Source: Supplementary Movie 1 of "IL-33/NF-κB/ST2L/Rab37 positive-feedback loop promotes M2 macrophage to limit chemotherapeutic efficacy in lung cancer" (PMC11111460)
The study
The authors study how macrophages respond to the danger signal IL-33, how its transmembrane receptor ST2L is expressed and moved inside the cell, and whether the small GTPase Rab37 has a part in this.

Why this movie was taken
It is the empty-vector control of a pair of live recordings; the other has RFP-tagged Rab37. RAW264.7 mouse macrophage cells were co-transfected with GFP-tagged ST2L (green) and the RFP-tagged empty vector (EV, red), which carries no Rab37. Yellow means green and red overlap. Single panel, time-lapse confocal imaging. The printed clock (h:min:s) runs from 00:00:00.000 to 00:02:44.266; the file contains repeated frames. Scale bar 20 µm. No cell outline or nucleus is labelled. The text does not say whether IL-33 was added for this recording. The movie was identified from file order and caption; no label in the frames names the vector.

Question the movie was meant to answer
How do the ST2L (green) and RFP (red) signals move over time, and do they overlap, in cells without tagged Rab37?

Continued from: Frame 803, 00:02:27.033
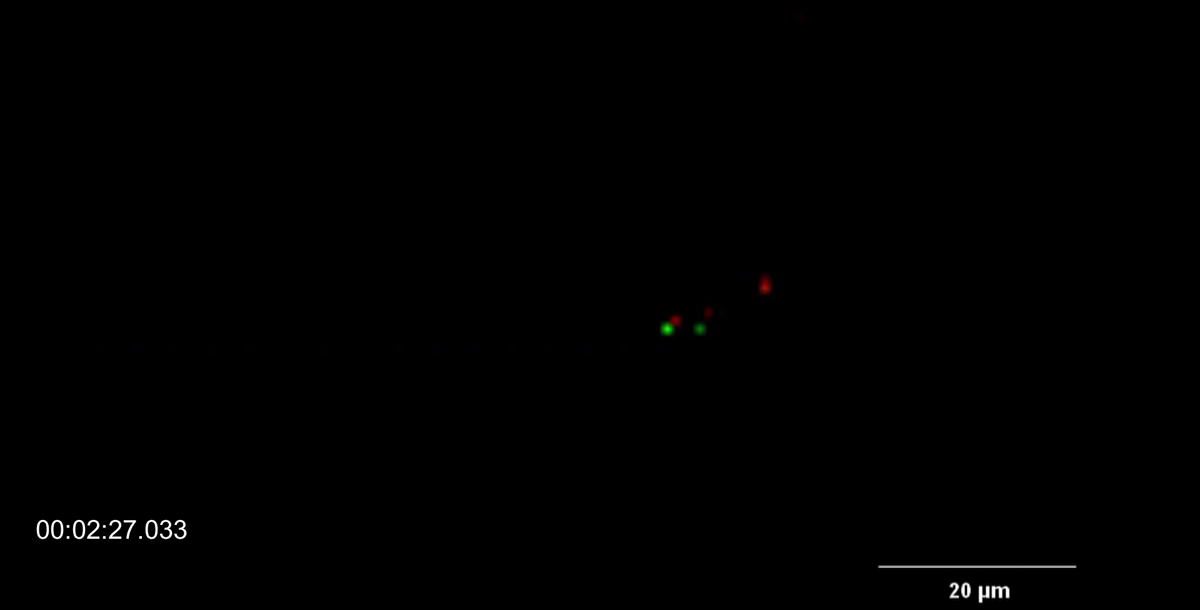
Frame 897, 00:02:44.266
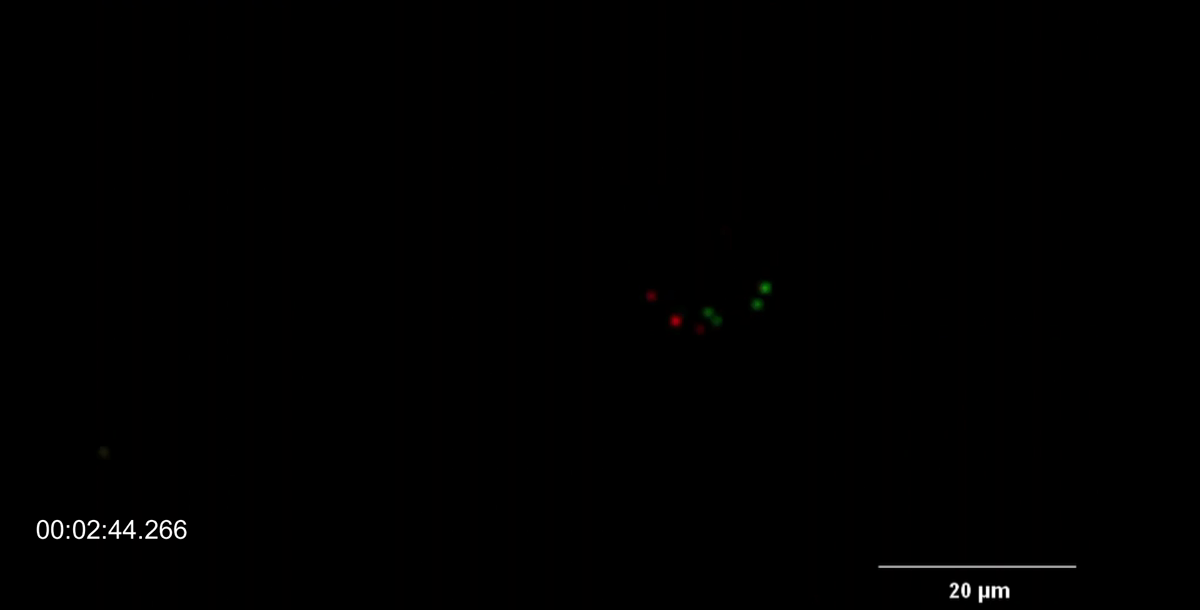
The macrophage ends the recording with ST2L still confined to the same arc, at sites that outlast any particular pairing with RFP. At the arc's right end, one site reads RFP, ST2L, RFP with an adjoining double-positive spot, RFP again at 162.4 s, and ends ST2L-positive. On the left side, another holds ST2L through five scans from 156.9 s, gaining RFP at the last, and ends as RFP. Such reversals suit tethered clusters or a membrane patch, weakly sampled in each label, better than repeated cargo exchange. The anchored left-end site is double-positive at 152.5 and 154.0 s but undetected from 155.5 s.

Detection has thinned over the recording. ST2L sites per scan fell from about 7 in the first quarter to 4 in the last, RFP from 6 to 3, and double-positive sites from 2.4 to 0.6. The upper edge lost most, while the lower arc kept nearly its early number of ST2L sites. Uniform bleaching alone would not spare one part, so the upper edge may also have left focus or lost receptor locally.

Over 50 µm away, signal recurs within 2–3 µm, supporting a structure in another cell. Without tagged Rab37, overlap recurs in the arc but sustained co-transport is not shown. Sparse detection could still hide brief vesicle runs, and surface delivery of ST2L cannot be judged.

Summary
Macrophages detect IL-33 through ST2L, and vesicle delivery, endocytosis, recycling and degradation set how much receptor reaches their surface. In this control without tagged Rab37, ST2L stayed within one cell-sized zone for 164 s, as sparse sites along an arc about 16 by 12 µm around a middle that stayed empty. This suits compartments around an unlabelled nucleus or a patchily detected cell edge.

The same few places were detected again and again, but their label content changed from scan to scan (about every 1.4 s). A lower-arc site showed ST2L in 5 of 11 scans from 111 to 125 s and 10 of 16 from 126 to 147 s. A spot seen in one scan was no likelier to be there in the next than 20 s later, as expected of fixed structures detected at random near threshold, not of vesicles exchanging cargo.

Brief dropouts of ST2L (16.9, 102.7, 140.1 s) reversed within seconds. Over the whole recording, however, detection thinned: ST2L from about 7 to 4 sites per scan, RFP from 6 to 3. Bleaching or focus loss may contribute; receptor degradation is not shown.

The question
The movie answers partly. ST2L and RFP overlap without tagged Rab37, at fixed places: about a third of RFP sites in the arc also carried ST2L, only 1.2–1.4 times what their shared places predict by chance. Double-positive sites fell from 2.4 to 0.6 per scan between the first and last quarters. The places used by the two labels almost coincide, so overlap alone is weak evidence of shared transport. No directed movement was detectable within the arc; the apparent joint steps at 4.8–5.9 s ended at places already in use. In a related study, puncta also barely moved in 293T cells carrying GFP-PD-1 and RFP empty vector (PMC10848371). Scans 1.4 s apart on a 0.83 µm grid could still miss brief runs. This recording cannot show what Rab37 does, nor judge surface delivery.

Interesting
First, structures over 50 µm from the arc, probably in another cell, did move: one about 7 µm in the first 24 s (0.26 µm/s), another about 12 µm from 60 to 120 s (0.20 µm/s), each showing both labels at times. Slow compartments or a moving cell process could explain this; I am confident in the movement, not its cause. A membrane dye would separate them.

Second, the arc's upper edge lost most of its signal (ST2L from 1.4 to 0.3 sites per scan) while the lower arc held steady at 1.4. Uniform bleaching cannot explain that; tilt out of focus or local receptor loss could. Z-stacks and surface ST2L staining would test it.

Third, vector RFP appears as spots at the same places as ST2L, although free RFP usually fills cytosol and nucleus. RFP resists lysosomal degradation and can accumulate there (PMC9385206); aggregation, autofluorescence, or a dim cytosolic pool sampled near threshold are alternatives. Confidence in any one is low. Raw intensities, single-label controls and LAMP1 labelling would help.

